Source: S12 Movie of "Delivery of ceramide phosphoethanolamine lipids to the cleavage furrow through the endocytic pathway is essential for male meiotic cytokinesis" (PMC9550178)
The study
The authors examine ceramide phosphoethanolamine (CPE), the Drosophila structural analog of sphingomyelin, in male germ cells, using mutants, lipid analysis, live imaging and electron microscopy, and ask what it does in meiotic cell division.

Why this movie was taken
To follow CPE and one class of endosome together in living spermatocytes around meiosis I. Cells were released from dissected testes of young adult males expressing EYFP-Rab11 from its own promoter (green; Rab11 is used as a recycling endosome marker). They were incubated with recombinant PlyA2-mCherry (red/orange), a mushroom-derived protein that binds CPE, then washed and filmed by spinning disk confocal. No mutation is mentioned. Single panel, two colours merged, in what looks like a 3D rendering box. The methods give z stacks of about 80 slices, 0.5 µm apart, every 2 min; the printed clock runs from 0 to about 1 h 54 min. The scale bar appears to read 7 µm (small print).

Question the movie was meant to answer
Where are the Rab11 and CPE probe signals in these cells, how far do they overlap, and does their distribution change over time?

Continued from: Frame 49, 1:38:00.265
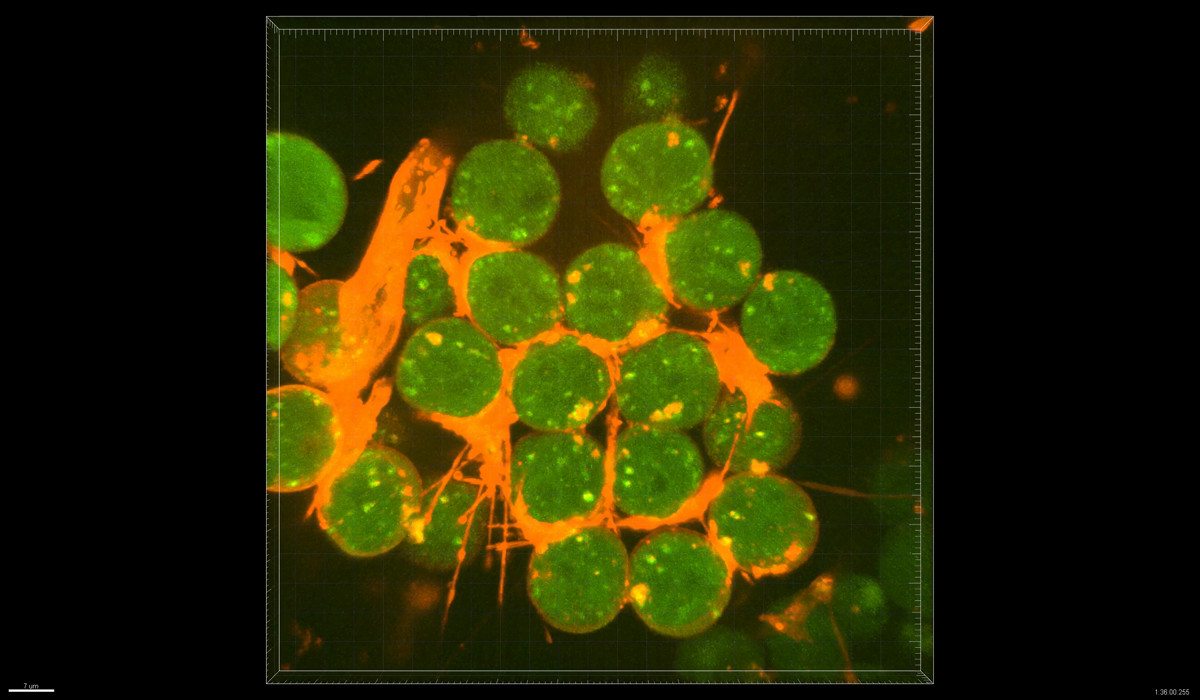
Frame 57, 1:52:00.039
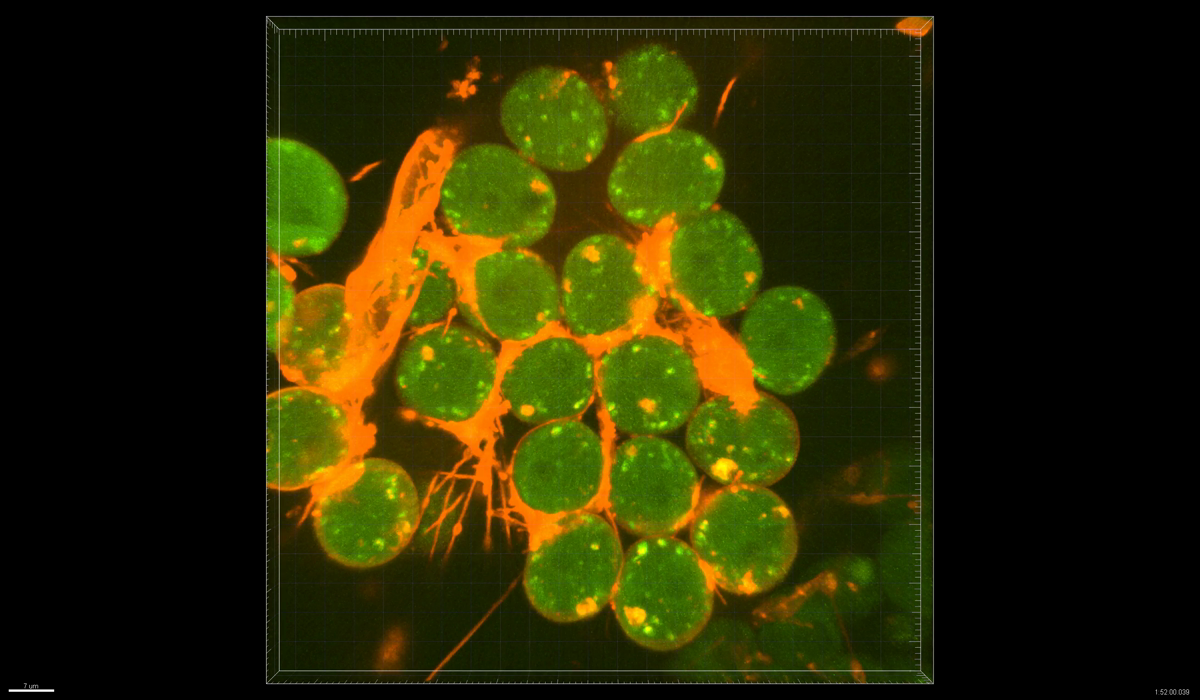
The daughters remain in the pause after meiosis I: they stay round, with no spindle arcs or furrows. Their probe-bearing membrane finishes leaving the division site as compact bodies. In the right-hand middle pair, the body beside the neck moves deeper into the upper daughter within the first few minutes; it then alternates between rounded, faint and irregular outlines, as expected of a lobed body turning through the focal depth. In the left-hand pair the body compacts but stays near the cortex. Homotypic fusion or microtubule-based gathering toward a centrosome could drive this; neither is labelled.

In the lowest pair, the left daughter's body comes in and out of view and is present at the end beside its sister's. Both daughters can therefore inherit this membrane, and its brief absence says nothing about passage through the bridge.

The compact bodies now carry strong probe but Rab11 no brighter than the cytoplasm around them, so they are better called CPE-rich than strongly double-positive. They may have shed Rab11 as they matured. Small, probe-poor Rab11 puncta become sparser in cell centres and lie mostly near the periphery in several daughters, around a smoother centre that may be a re-formed nucleus. The laggard's partner is mostly out of view, so its neck clearance cannot be judged.

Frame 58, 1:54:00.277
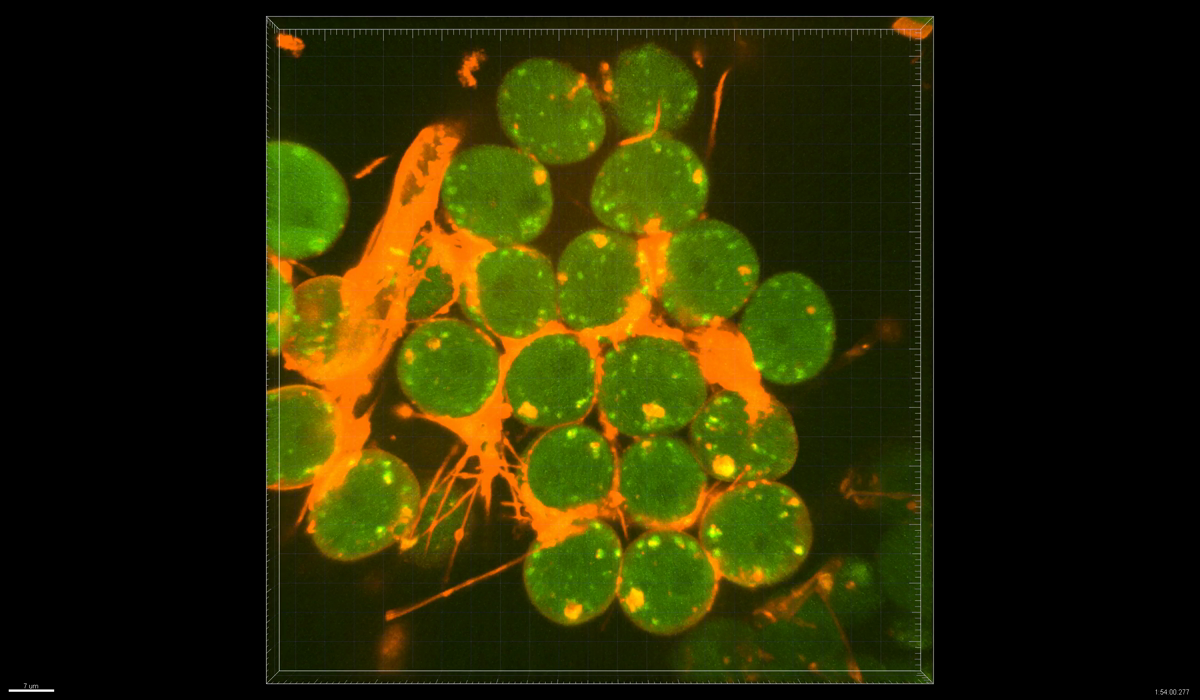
The daughters remain in the pause after meiosis I. They are round and uncleaved, with no returning spindle arcs, so the film ends without visible entry into meiosis II. That is not a delay: the clustered cells cleaved only about 50–60 minutes earlier, and the pause between the fly meiotic divisions averages about 54 minutes in other live imaging [PMC5957430]. Over these two minutes the cells only jostle and turn slightly, and their large CPE-rich bodies persist in both daughters of the lowest pair and in the upper daughters of both middle pairs. A smaller probe-bearing body is now visible in the lower daughter of the left-hand middle pair, probably through rotation into view.

Across the movie, membrane bearing the probe and Rab11 occupies the division plane, in some cells before the furrow deepens, packs into the necks, then leaves as compact bodies in which probe dominates. That fits a mobile CPE-bearing endosome pool that carries Rab11 most clearly during cytokinesis, although membrane fusion was never resolved and necessity was not tested. Many small Rab11 puncta still lack obvious probe, so overlap stays partial.

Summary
Primary spermatocytes must add surface membrane as they cleave, and fly Rab11 is known from other work to be needed for this. Here, Rab11 marks many cytoplasmic puncta; the CPE probe, probably taken up by endocytosis, joins some of them. From 0:00 to about 0:32 the cells are uncleaved, and Rab11 arcs and fans suggest spindle assembly. Most cells in the cluster begin to elongate within about six minutes of one another, and by 0:48 some have shallow waists. In several cells, large probe-bearing bodies already lie across the spindle middle before the furrow deepens. Between about 0:50 and 1:02 the cells cleave, and bodies positive for both markers pack into the necks between daughters. A laggard cleaves by about 1:06. From about 1:10, the spindle-flanking arcs fade and neck clusters condense or loosen at different times, leaving compact bodies inside the daughters, in which the probe increasingly dominates over Rab11. At 1:54 the daughters are round and show no sign of meiosis II, as expected for a pause of about 54 minutes [PMC5957430]. The sequence fits a mobile endosome pool positioned for cleavage, probably along microtubules, then released. Fusion with the surface was not resolved.

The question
The movie answers location and timing clearly, and overlap only partly. Rab11 is in cytoplasmic puncta and spindle-flanking arcs; the probe is strongest on membranes between cells, with a subset of internal bodies. At 0:00 about a third of Rab11 puncta have probe beside or on them, against about 15% expected by chance, and the fraction varies several-fold between cells. By 0:48 large probe-bearing bodies sit at mid-cell in the lowest and left cells but not in all. At 1:02 they are at nearly every visible neck, the clearest redistribution, while Rab11 puncta as a whole show little equatorial bias. By about 1:36 and 1:54 most lie inside daughters as compact bodies, and about a quarter of Rab11 puncta overlap probe. These values come from a merged rendering, so superposition in depth may inflate overlap. The movie does not show that CPE or Rab11 is required. In the companion movie with dominant-negative Rab11, probe bodies stay away from the waist and a furrowed cell becomes round again, which supports a need for Rab11.

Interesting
1. Rab11 outlines spindle-flanking arcs with little probe. Rab11 may have a second, CPE-poor pool on the spindle envelope, or these arcs may be dense rows of vesicles or signal near the ER layers that wrap this spindle [PMC6713755]. The pattern is fairly certain, its identity is not. Test with ER and tubulin markers and correlative electron microscopy.

2. The probe-bearing bodies change composition: Rab11 matches the surrounding cytoplasm in the neck clusters at 1:04 but is well below it in the compact bodies by 1:52, although cytoplasmic Rab11 falls only about 10%. They may lose Rab11 as they mature; probe-bearing clusters in the companion Rab7 movie overlap Rab7. Confidence is moderate, because the merged display limits separation of the markers. Test by imaging Rab11, Rab7 and the probe together in separate channels.

3. Probe load differs between cells: the lowest and right-edge cells have the most probe bodies, and the isolated laggard gains them, but the uppermost and upper-right cells, also at the cluster's edge, have few. Simple exposure therefore does not explain it; local probe access, depth in the stack or real differences in uptake could. Any link to the laggard's delay is a guess from one cell. Test with varied probe doses, a control surface label and a non-binding probe, scoring division time.

